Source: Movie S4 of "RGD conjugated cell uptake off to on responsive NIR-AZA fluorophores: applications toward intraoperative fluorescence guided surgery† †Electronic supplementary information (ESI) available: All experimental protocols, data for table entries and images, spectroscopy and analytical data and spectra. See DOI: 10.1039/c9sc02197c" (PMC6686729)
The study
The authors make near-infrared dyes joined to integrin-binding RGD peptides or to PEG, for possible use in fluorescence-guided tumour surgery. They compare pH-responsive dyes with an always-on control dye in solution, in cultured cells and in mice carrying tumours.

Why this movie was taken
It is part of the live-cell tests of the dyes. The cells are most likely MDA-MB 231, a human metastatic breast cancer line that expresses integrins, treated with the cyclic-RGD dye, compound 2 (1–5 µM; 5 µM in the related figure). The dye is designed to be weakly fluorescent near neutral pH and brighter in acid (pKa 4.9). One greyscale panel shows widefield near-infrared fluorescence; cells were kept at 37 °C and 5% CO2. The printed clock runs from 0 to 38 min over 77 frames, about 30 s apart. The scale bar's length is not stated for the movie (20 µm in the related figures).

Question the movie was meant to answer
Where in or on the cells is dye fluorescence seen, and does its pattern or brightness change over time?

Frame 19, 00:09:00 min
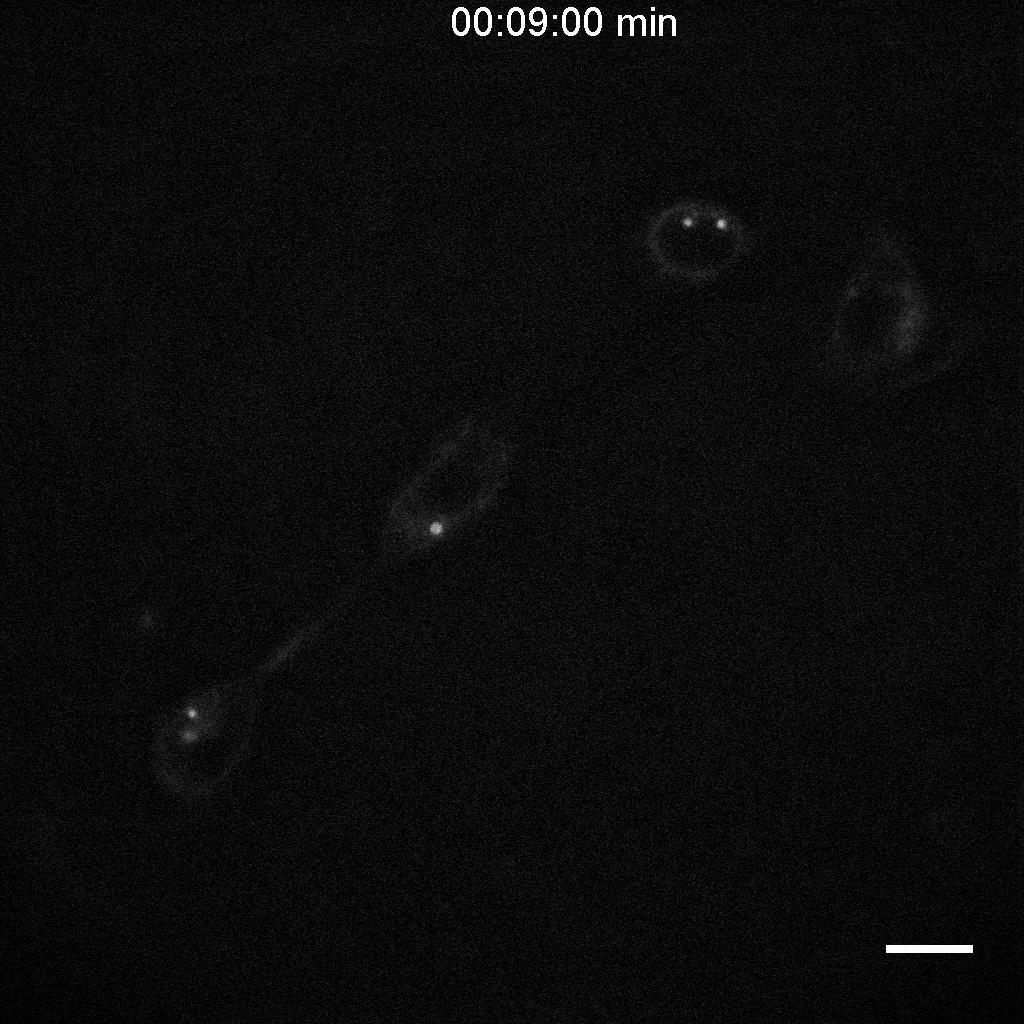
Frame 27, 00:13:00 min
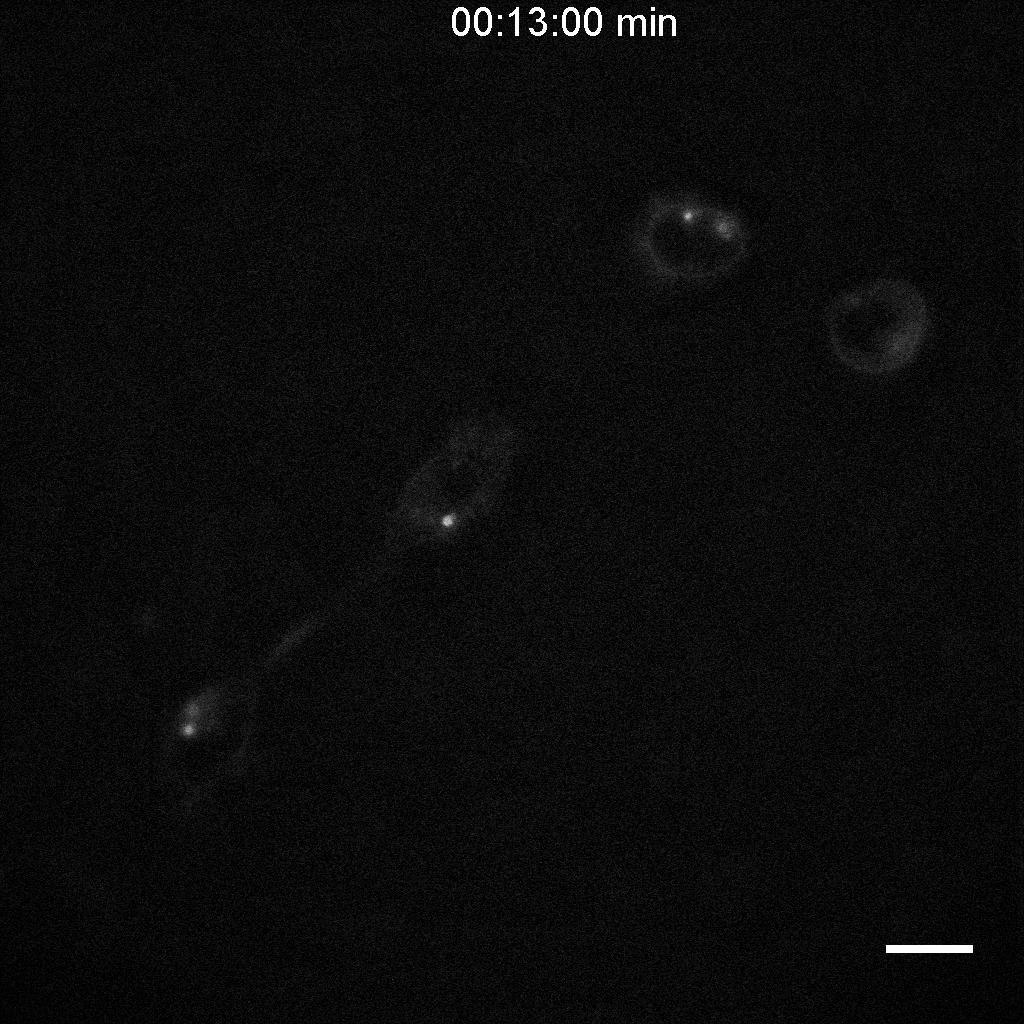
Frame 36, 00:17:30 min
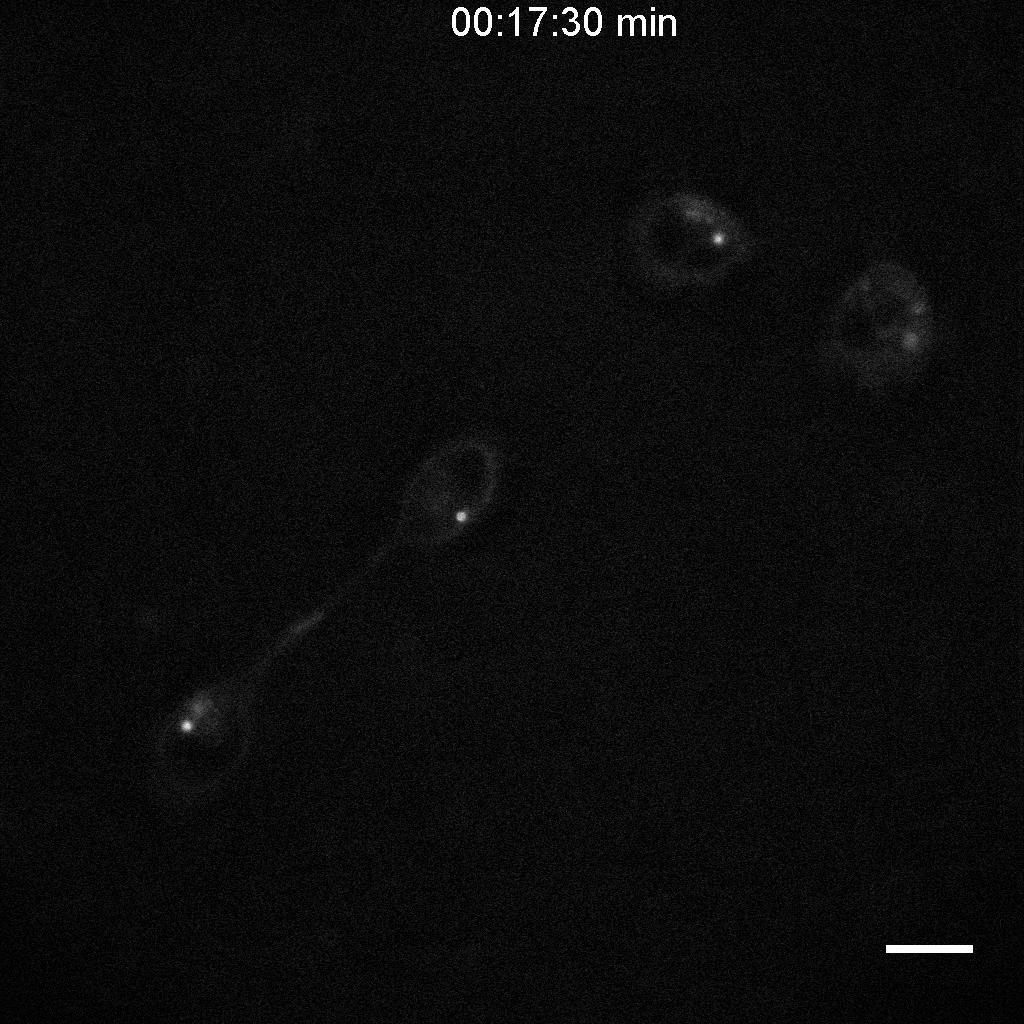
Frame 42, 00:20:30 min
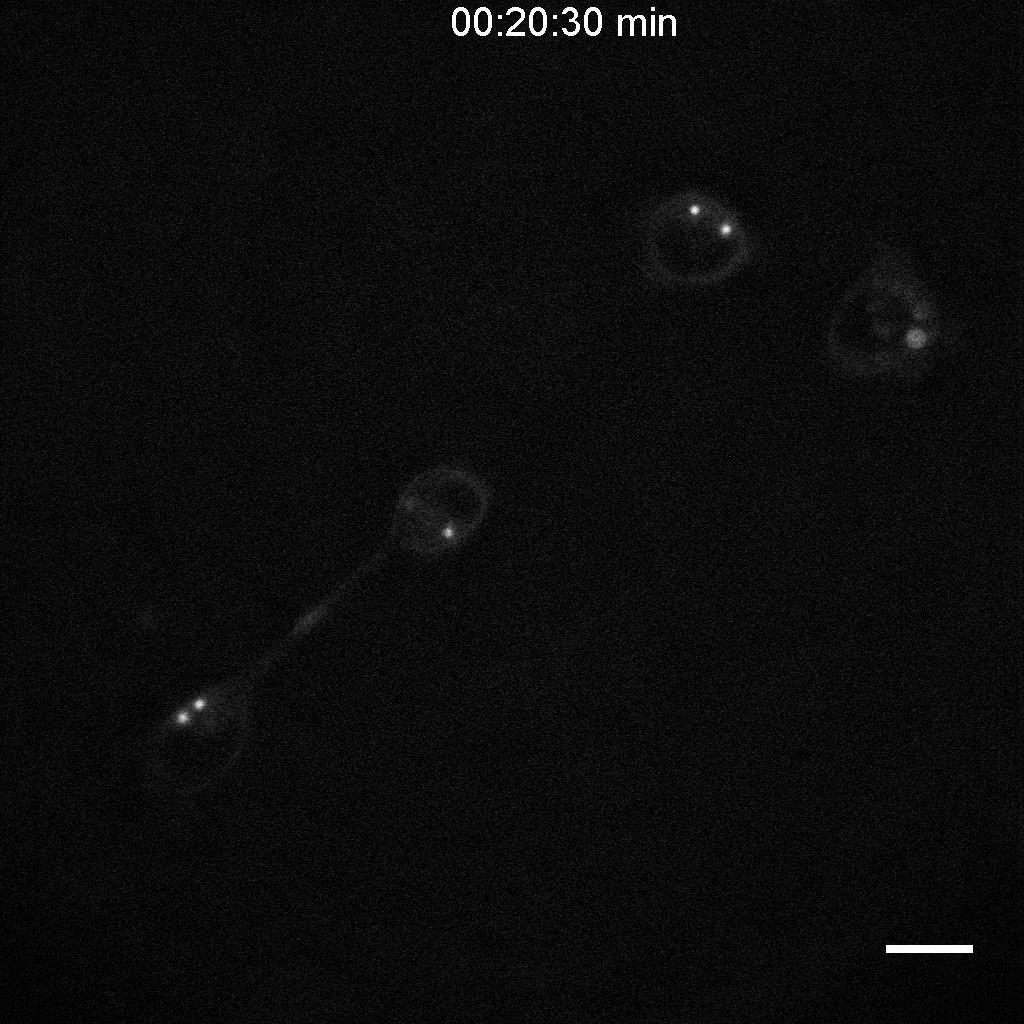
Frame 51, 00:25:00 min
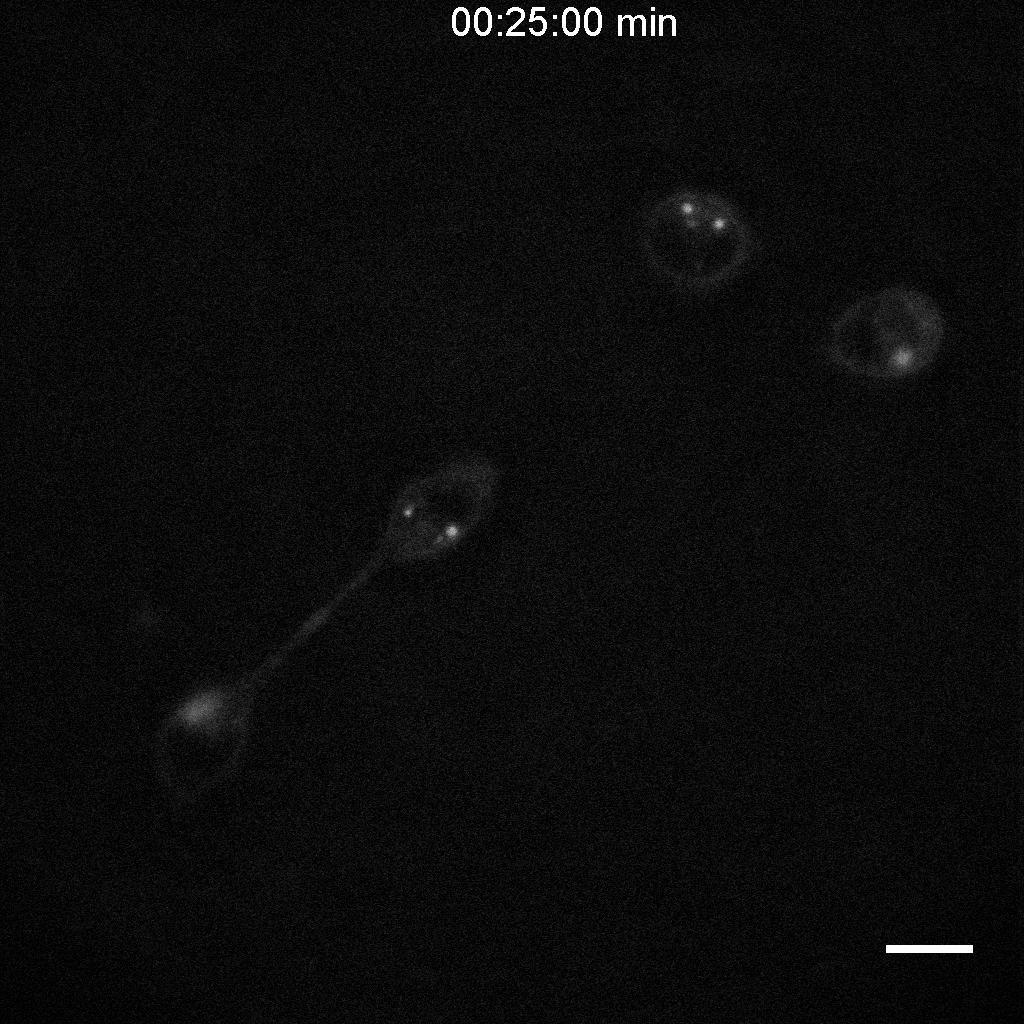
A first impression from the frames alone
A thickening on the strand moves one way toward the spindle-shaped cell and shortens from a long streak to a compact bead. Seen: at 6.5-9.5 min the thick segment is an elongated streak near the lower cell. By about 20 min it lies nearer midway, and around 32-34 min it is a small node closer to the spindle-shaped cell. The net shift is roughly 12-15 µm if the bar is 20 µm, with no clear reversal. Known: cargo-filled bulges travel along tunnelling nanotubes, while a midbody normally stays fixed in its bridge. Inference: this could be dye-bearing cargo or a membrane swelling passing between tumour cells. If it carries acidified vesicles, the dye would be reporting organelle transfer. The segment fades around 27-29 min, so it may not be one object throughout.

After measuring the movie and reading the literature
A swelling between two cells creeps and splits
On the one strand joining two cells (most likely breast cancer cells), a dye-bright swelling crept about 14 µm toward one cell while shrinking to a bead, and once, midway, a smaller bright patch left it and ran several times faster to that cell's edge; what either one contains was not tested.

What cannot be said comes first. No marker in this movie identifies the strand, the swelling or its contents, and there is one strand, one split and no usable replicate in four other movies.

On that strand, the reader's observation is right. Two cells, most likely MDA-MB-231, are joined by a thread about 43-51 µm long. A bright swelling on it moves about 14.4 µm toward the spindle-shaped cell between 9 and 36 min, assuming a 20 µm bar. It gains distance from the lower neck and loses distance to the upper one under all nine neck definitions tried, so it is fixed to neither cell. It shortens from 12.6 to about 4 µm, with slight lengthening at the end. Drift, saturation, repeated frames and better focus do not explain it.

The reader's 'fading' at 27-29 min is a split. A smaller bright patch leaves the front at frame 57 and reaches the spindle cell's neck by about frames 66-68, while the rest stays as the bead. In independent frame pairs its speed is 2.98 ± 0.35 µm/min; the same track search at five other times finds nothing comparable, and it stays on the strand's axis. A single rigid strand sliding past cannot give two speeds at once.

Some results cut the other way. The swelling loses more light than the region ahead gains, part of the change precedes the distinct packet, and strand light falls overall. Brightening at the neck is confounded by the neck moving inward. A packet toward the lower cell is not above noise. Faint dye lies along the outlines and strand from the start, so brightness does not show acidic organelles.

The best reading, about 55%, is material moving along an intercellular strand. A midbody in a sliding late bridge (27%) remains possible: a faint early node lies near the bead's final place but cannot be followed. Pearling of a slackening strand is about 15%. Tubulin, membrane and midbody markers at faster frame rates would decide.

The source paper uses the movie only for vesicle sizes; Figs 5, 6, S7 and S8 do not show the motion. The nearest paper opened, PMC5591308, already reports membrane aggregates moving one way along MDA-MB-231 nanotubes at 2.7 ± 0.3 µm/min, close to the packet. What remains new is one instance of a long swelling that creeps, compacts and releases a faster part: a new case of a known kind.

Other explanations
1. Midbody/stem body of a late cytokinetic bridge, with bridge being fed out by one cell and taken up by the other, about 0.27. For: two cells with dye vesicles facing the strand; compaction to a roughly 4 µm bead near mid-strand; faint node at px 243 in frames 1-8 (4.5 and 3.7 against background 1.4 and 1.0, SD about 0.5) near the bead's final 237. Against: bright body over 12 µm long at first; 14 µm shift relative to both necks; packet shed; strand of 43-51 µm is longer than the 5-30 µm HeLa bridges in PMC8781846. No division is seen and no marker exists: untested.
2. Pearling or residual cytoplasm on a slackening strand, about 0.15. For: neck-to-neck length falls from about 51 to 43 µm as the streak rounds up, the strand bows sideways, and cells round up. Against: it does not by itself predict the directed packet, though squeezed fluid could move this way.
3. Focus artefact, about 0.03: wide-window light and the split speak against it.
Packet on the strand's outer surface rather than inside: not resolved.

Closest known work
Nearest opened: PMC5591308 (passages). MDA-MB-231 nanotubes; membrane aggregates move one way at 2.7 ± 0.3 µm/min (21 tracks). Same: likely cell line, thin strand, packet speed, directed motion; delivery into the cell unproven there too. Left as new: a swelling first over 12 µm long that creeps, shortens to about 4 µm and releases a faster part, seen once; not in the passages read.
PMC8781846 (passages): HeLa mitotic bridges 5-30 µm; particle-loaded endolysosomes at the bridge apex but not within it.
PMC4476149 (passages): lysosomes, mitochondria and lipid droplets in endothelial nanotubes.
Abstracts only: PMC5833423, mitochondria at 17.5 nm/s, about 1.05 µm/min; PMC7018976, membrane mechanics can bead a nanotube; PMC5362504, mitochondria transfer between bladder cancer cells.

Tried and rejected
Swelling fixed to lower neck, upper neck, or carried by uniform stretch: rejected, 9 of 9 neck definitions. Drift, saturation, repeated frames, focus-only brightening: rejected. Packet off the strand axis: an apparent sideways offset proved to be bowing of the whole strand. Packet fully accounting for the swelling's loss: not shown, budget does not close. Leftward packet: not above nulls. Persistent node through the film: not followable. Replicate: none usable in 4 movies. Single-Gaussian fits were unstable before frame 25 and around frame 58, so half-maximum widths and two-peak fits were used.

